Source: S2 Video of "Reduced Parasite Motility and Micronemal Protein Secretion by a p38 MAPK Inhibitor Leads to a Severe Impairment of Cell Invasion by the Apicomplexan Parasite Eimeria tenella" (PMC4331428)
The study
The authors test whether inhibitors of MAP kinase pathways affect how sporozoites of Eimeria tenella, an apicomplexan parasite of chickens, enter epithelial cells, and whether any effect comes from the host cell or the parasite.

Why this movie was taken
It is part of a host-cell-free gliding motility assay. Purified sporozoites (Wisconsin strain, expressing YFP) were incubated in a 24-well plate for 1 h at 37 °C in medium with 5% serum and 25 µM SB203580, a p38 MAPK inhibitor, then recorded for 30 s. Motile sporozoites were counted from such recordings. Companion movies show the solvent control (DMSO) and sporozoites pre-treated with DMSO or inhibitor that was then diluted out. Single panel, no host cells; no colour marker is described for this assay and the optics are not stated. No printed clock or scale bar; the frame interval is not given (137 frames in the file).

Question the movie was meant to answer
Do sporozoites move when SB203580 is present, and if so, how many and in what way?

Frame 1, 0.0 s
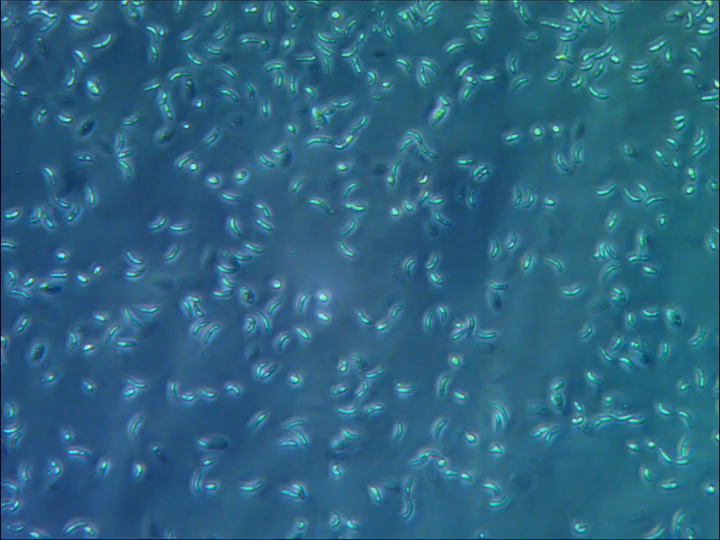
These are several hundred free *Eimeria tenella* sporozoites, the invasive stage that enters chicken gut epithelium, after an hour in the p38 inhibitor SB203580. Each is a single polarised cell, and most keep the slender crescent shape that the subpellicular microtubules and inner membrane complex maintain. The bright, highly refractile bodies inside many of them are probably refractile bodies, protein stores typical of *Eimeria* sporozoites; the largest usually lies behind the nucleus.

In apicomplexans generally, micronemes release adhesins at the apical tip, and an actin–myosin motor beneath the plasma membrane drives them rearward. When the adhesins grip a surface, the cell glides forward without cilia or much change of shape. The same machinery powers host-cell entry. With no host cells here, a loss of movement would point to the parasite itself, perhaps to one of its own kinases.

The sporozoites lie in all orientations, singly and in loose groups. The compact, bright forms could be crescents seen end-on, tilted or attached by one end, or rounded cells; the darker granular ovals are probably leftover sporocysts or damaged cells. Intact shape argues against widespread lysis, but one frame cannot show whether the cells are gliding, attached or inert.

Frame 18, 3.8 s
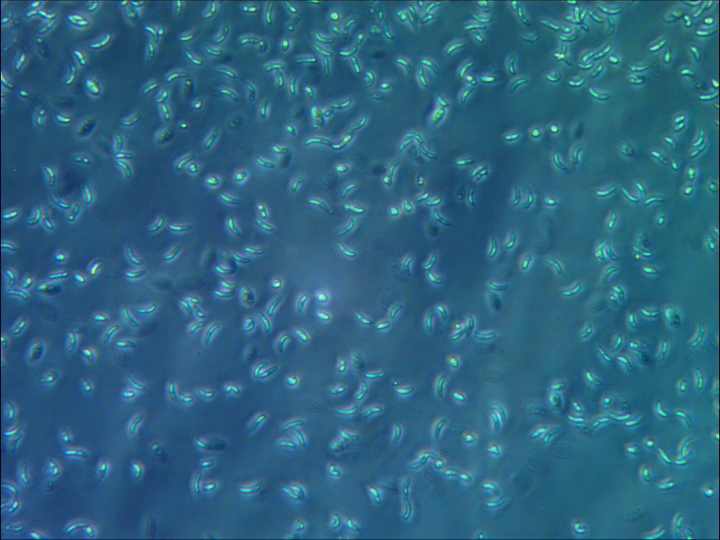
Almost all the sporozoites stay where they were, so gliding is absent or very rare over these few seconds. Neighbouring crescents keep the same spacing and orientation, and the slight common shift of the field is not parasite movement. In *Toxoplasma* moving through gel, tachyzoites average about 0.6 and reach 2 micrometres per second (PMC3906025), so an active glider should have moved a visible fraction of its body length if the labelled times are right.

The liveliest spot is on the right, beside a dark granular oval. There a crescent lying crosswise swings to nearly upright between 0.4 and 0.9 s. One of the two cells then shrinks to a bright spot by about 2.4 s, probably standing on end, while the other comes to lie across the end of the oval by 3.8 s. They overlap too closely to say which is which, but cells a body length away do not stir, so the force is local.

Elsewhere, a compact, bright cell on the left gradually shows a longer, crescent profile, while a crescent in a nearby pair becomes compact. Both probably tilted or pivoted about an attached end. This could be residual motor activity or passive rocking, and it supports the earlier idea that some compact forms are crescents seen end-on.

Faint oval shells, probably empty sporocyst walls, also keep their places, so no current is sweeping the field. Stillness alone cannot show that SB203580 caused it; that needs the DMSO control.

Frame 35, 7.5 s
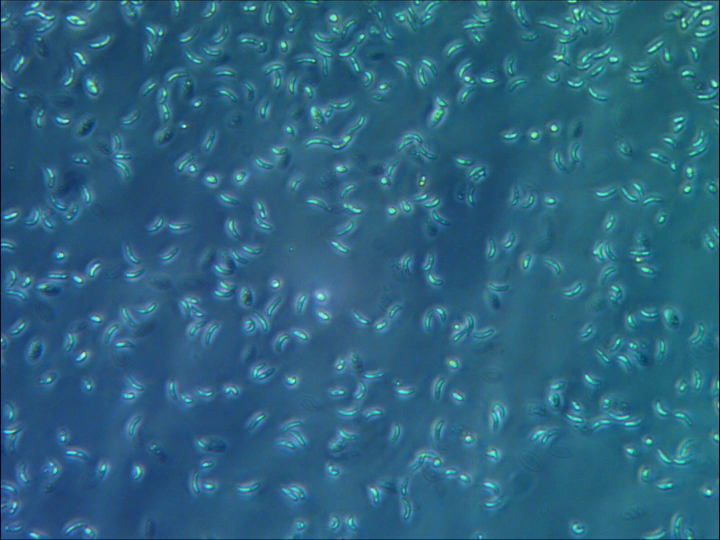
The sporozoites remain almost entirely non-gliding: the crescents keep their places within pairs and chains, and none can be followed travelling a body length. A second 3.7 s without gliding makes a brief pause between glides a less likely explanation for most of the population.

Some cells nevertheless turn. In the lower left, a lone compact cell beside an upright crescent pivots about a quarter turn clockwise: its bright end points away to the upper left at 3.8 s, straight up at about 6 s and to the upper right by 7.5 s. It had already swung the same way in the previous interval, and the crescent beside it keeps its orientation. A steady one-way turn beside a still neighbour suggests motor torque on a cell held by one end, like slow twirling in *Toxoplasma*, in which the upright cell rotates on its posterior end (PMC3906025). A passive swivel is not excluded.

Left of centre, another cell stays compact, with two bright bodies, until 6.6 s, then visibly lengthens by 6.8 s, within one frame, and is slender by 7.5 s while the crescent touching it barely moves. It probably tipped down toward the focal plane, and the two bodies fit the anterior and posterior refractile bodies of *Eimeria* (PMC10081493). The empty sporocyst walls stay put too, so bulk flow is an unlikely cause. If these movements are active, the inhibitor has left some force without productive gliding.

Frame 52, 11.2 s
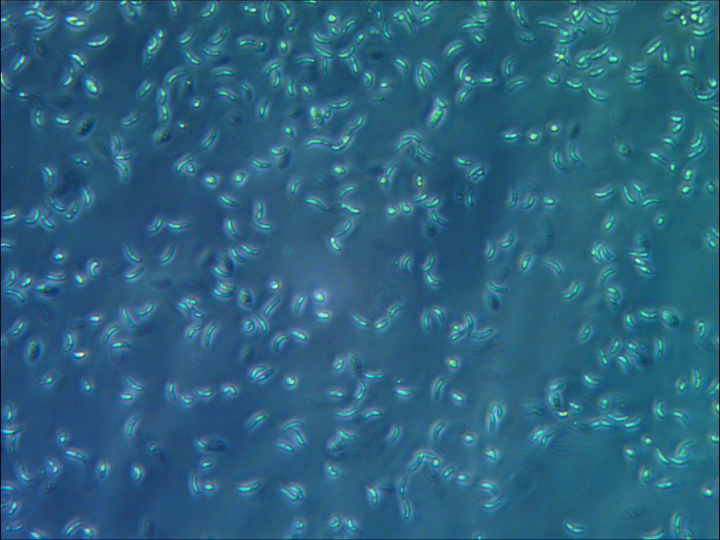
A few sporozoites can still glide in SB203580, though only in short bursts. Low in the field on the right, a crescent at the end of a chain stays still until about 8.4 s, then follows its own curve forward by about half a body length in 0.7 s. Its trailing end leaves the chain as its leading end advances to the edge of a dark granular oval. It stops there at about 9.3 s, shrinks to a bright spot by 9.5 s, probably tipping up on one end, and slowly lengthens again. The tail follows the leading end and the rest of the chain holds position, so this is a motor-driven glide and not a flip or a current.

In the upper right corner, a second cell's bright leading end sweeps round an arc of about two-thirds of a body length between 8.6 and 9.9 s, with its tail drawn along more slowly, and ends against a compact neighbour. Near the top on the left, a third crescent slips about a quarter of its length along its axis from 9.9 to 10.8 s and is bending by 11.2 s.

Elsewhere, a crescent near the centre shortens into a compact form with one bright end, and the pivoting cell in the lower left completes about half a turn. The motor, adhesion and grip along the body therefore all still work in some cells, but each run stops within about one body length. Only the DMSO movie can show whether the drug made them so short and so rare.

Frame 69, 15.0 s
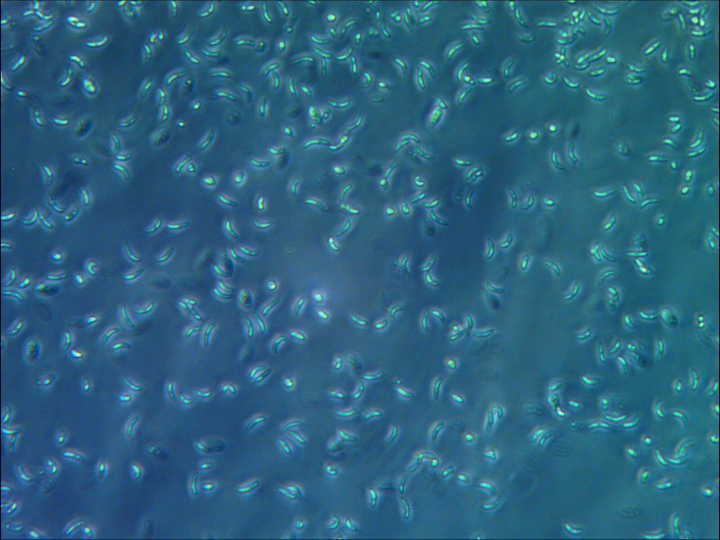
The sporozoites still shift posture without travelling. Left of centre, the upright member of an L-shaped pair pulls clear of its partner between 11.2 and 11.9 s, then tilts and shortens more slowly into a compact, bright form by 15.0 s. Its partner barely moves, so a shared current is an unlikely cause. The cell has probably let go along its side and tipped up on one end, with its refractile contents now seen nearly end-on.

At the right edge, a crescent goes through the fastest shape change here. It is a tight hook by 11.2 s, swings the open side of the hook round by about a quarter turn by 11.9 s, loosens by 12.6 s, and then settles as two bright spots. A passive cell rocking on its tether should not fold and turn within a second, so this cell is probably bending and turning by its own force. The reverse also occurs: below the L-shaped pair, a ring-like cell beside a crescent keeps its curl until 13.5 s and is a crescent by 13.9 s.

In *Toxoplasma*, zoites can rise on their posterior end and twirl without advancing (PMC3906025). These changes could be a weak version of that, but no repeated spinning is visible, and loosely held cells could also rock passively. No sustained gliding appears, so the remaining motor activity in SB203580 yields little forward travel.

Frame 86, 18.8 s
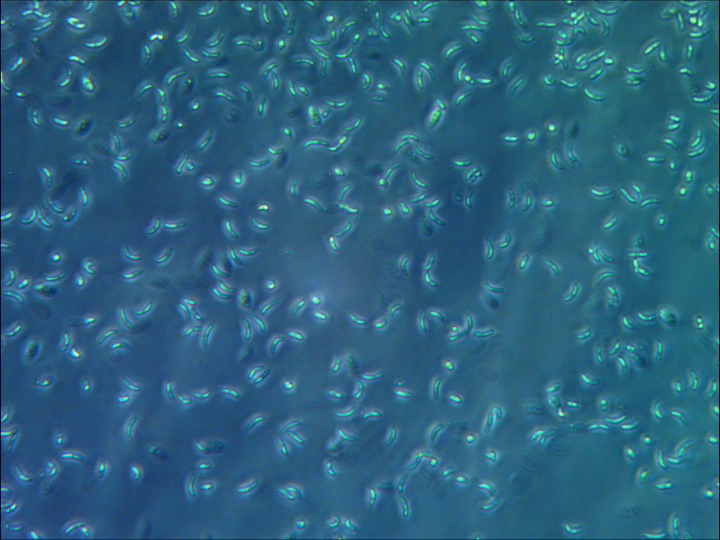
One sporozoite turns steadily in place, a further sign that some motor activity survives in SB203580. Left of centre, a compact, bright cell just above a crescent swings about a quarter turn clockwise, from upright to crosswise, between about 15.7 and 18.8 s. It is the cell that earlier pulled clear of that crescent and tipped up. It turns in one direction without leaving its spot, and the crescent below it keeps its orientation. Random rocking should reverse and a current should turn the neighbour too, so the cell is probably pivoting on an attached end under weak motor force. This resembles the start of *Toxoplasma* twirling, but a quarter turn is not a full spin, and slow passive swivelling on a tether remains possible.

Elsewhere, two folded cells snap open without travelling. The cell ending a chain in the lower left is sharply bent between its two refractile bodies until 15.7 s and is an open crescent by 15.9 s. A curled cell right of centre keeps its hook until 17.2 s and is open by 17.4 s. Each opens within about one frame after seconds of holding the bend, which looks more like elastic recoil of a flexed body than slow tipping, although a quick tilt could add to it. Sustained gliding is still absent. Adhesion at one end, without grip along the body, could explain turning without progress, though the movie does not show the contacts.

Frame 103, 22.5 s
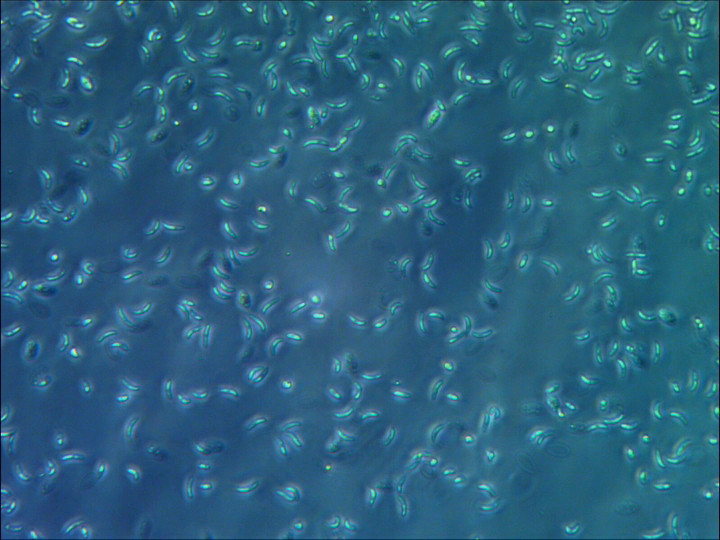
The sporozoites keep changing posture without travelling. Left of centre, a crescent curls slowly and steadily: its bend is already deeper at 18.8 s, it is J-shaped by about 20.5 s, and it is a hook by 22.5 s, while the cell just below it keeps its profile. The distance between its ends falls by about a fifth, yet its projected area does not shrink. A rigid crescent tipping toward the viewing axis should lose area as it shortens, so the cell is probably bending its body in the plane of view. This could be motor activity spent on flexion, or the slow yielding of an elastic cytoskeleton.

Other cells tip up instead. A short, elongated cell low in the field shrinks between 18.8 and 20.7 s to a small bright spot with much less projected area, as expected for a cell standing on end. On the right, near the top, a crescent turns into a small bright form between 19.4 and 20.1 s and lengthens again by 22.5 s.

The cell that made the quarter turn still lies crosswise at 22.5 s, having dipped only slightly further and back, so its rotation has stalled and a complete spin is not visible.

No body-length displacement is evident in this interval. Brief, local movements therefore persist in SB203580 without obvious sustained gliding, suggesting that cells are loosely held or weakly active rather than uniformly rigid.

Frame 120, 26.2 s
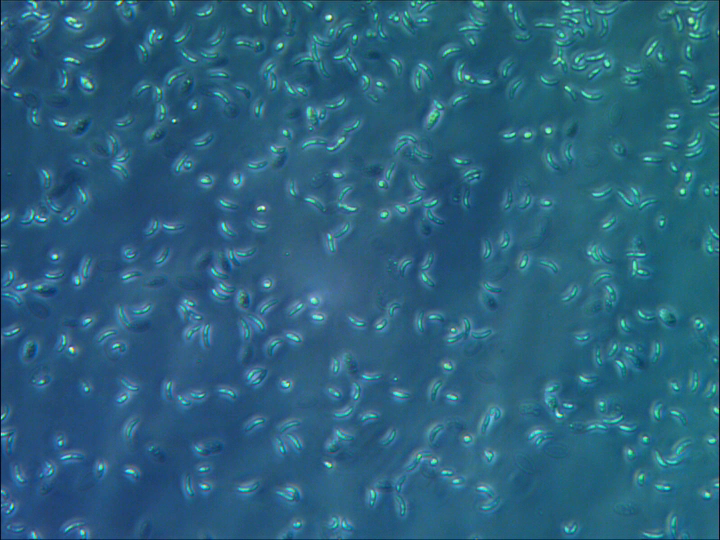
One sporozoite springs from a tight hook back into a crescent, which favours active bending over simple rocking. At the left, beside a compact, bright neighbour, a hooked cell keeps its shape until 23.6 s. It is open by 23.8 s, within about one frame, and then holds the longer shape through 26.2 s, while the neighbour stays put. It is not the crescent that has just curled: that cell lies a little to its right and goes on closing into a ring through this interval. A rigid crescent can look more strongly curved when tilted, but its ends should not appear to fold back as nearly as they do here. The cell has probably flexed and recoiled as its elastic cytoskeleton straightened, although a twist out of the focal plane remains possible at this resolution.

The contrast in speed is telling. The neighbouring cell curls over several seconds, whereas this one opens in about a fifth of a second. Slow loading and fast release would fit a bent body held at its ends until one of them lets go, but the contacts cannot be seen.

The cell ends where it began, so the movement gains no ground. Almost every other sporozoite keeps its position, and no sustained glide appears. SB203580 therefore coexists with occasional brief movement, but whether it suppresses gliding still depends on the DMSO control.

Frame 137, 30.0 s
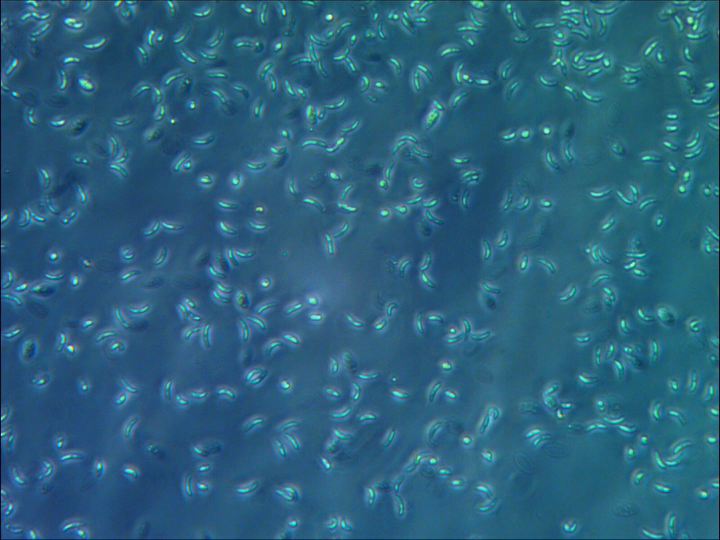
The sporozoite that sprang open now makes a short forward slip and then rears up. At the left, it lies beside its compact neighbour until about 28.0 s, then slides along its own axis by at least a third of a body length in half a second, leaving that neighbour behind. It looks shorter and more bent at 28.9 s and is a small bright spot by 29.3 s that has dimmed by 30.0 s. The neighbour hardly changes, so the cell has probably glided briefly, lost its grip along the body and reared up on one end, carrying its refractile contents out of focus. Glide, stop and rear is also what the chain-end cell did at 8.4–9.5 s, so the two may share a cause: grip that gives way after a fraction of a body length.

Low in the field, the cell that had shrunk to a small bright spot lengthens again, so upending appears reversible. The crescent that curled slowly is still a ring at the end.

The recording ends with almost all sporozoites in place and no sustained glide. Some cells in SB203580 still slip, pivot, bend and tip, probably through residual motor activity without lasting grip, but the drug's effect can be judged only against DMSO.

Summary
*Eimeria tenella* sporozoites are polarised, crescent-shaped cells held in shape by a cortical cytoskeleton. In apicomplexans generally, adhesins secreted at the apical tip are pulled rearward by an actin–myosin motor, so a gripping cell glides and can push into a host cell. In this movie, after an hour in SB203580, several hundred sporozoites kept their shape and almost all held their places from 0 to 30 s, as did faint, probably empty sporocyst walls, so no current swept the field.

A minority moved one at a time beside still neighbours. A chain-end cell glided about half a body length at 8.4–9.0 s and then reared up, while another swept an arc in the upper right corner at 8.6–9.9 s. One lone cell pivoted about half a turn over the first 11 s. Another pulled off its partner at 11.2–11.9 s, tipped up, and turned a quarter circle at 15.7–18.8 s. One crescent curled slowly from about 18.8 s and stayed curled. A different, already hooked cell sprang open at 23.6–23.8 s, slipped forward at 28.0–28.5 s and reared up.

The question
The movie answers partly. Some sporozoites move in SB203580, but in short bursts: glides of at most about one body length, pivoting, bending and tipping, with no sustained gliding that I could follow. The frames at 0, 7.5, 15.0, 22.5 and 30.0 s show this, since most pairs and chains persist. About a dozen places changed strongly, and more changed weakly, among roughly 400 cells; crowding and tilting hide others, so this is not a count of motile cells.

The single DMSO recording does not look very different: almost all its sporozoites also hold their places, a similar number of places change strongly, and cells there rear and pivot too. In the DMSO pre-treated recording a few cells travel more than a body length, with a trail of about three, farther than any I followed in SB203580. The recording of cells pre-treated with SB203580 and then washed has fewer active places, though a pair there separates along with an oval sporocyst. One field per condition cannot show whether the drug suppresses gliding or whether that is reversible; counts over many fields are needed.

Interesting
1. Short glides end in rearing, at 8.4–9.5 s and 28.0–29.3 s. The cells may lose grip along the body while one pole stays attached. I am confident of the sequence, but not of the cause. Interference reflection imaging could map contacts, and cytochalasin D, which blocks *Eimeria* gliding (PMC10081493), would show how much of the movement is passive.

2. Sporozoites bend slowly and open fast. One curls over several seconds from 18.8 s without losing projected area, which tilting should reduce; folded cells open within about 0.2 s at 15.9, 17.4 and 23.8 s. Elastic recoil after an end lets go would fit, with moderate confidence. Fast three-dimensional imaging of the YFP would separate bending from twisting.

3. Many sporozoites stay touching in pairs and chains. They could be sticking through secreted adhesins or simply be crowded or incompletely dispersed. The contacts are clear, but adhesion is a guess. Comparing clustering with DMSO at several densities, with microneme secretion blocked and under gentle flow, would test it.

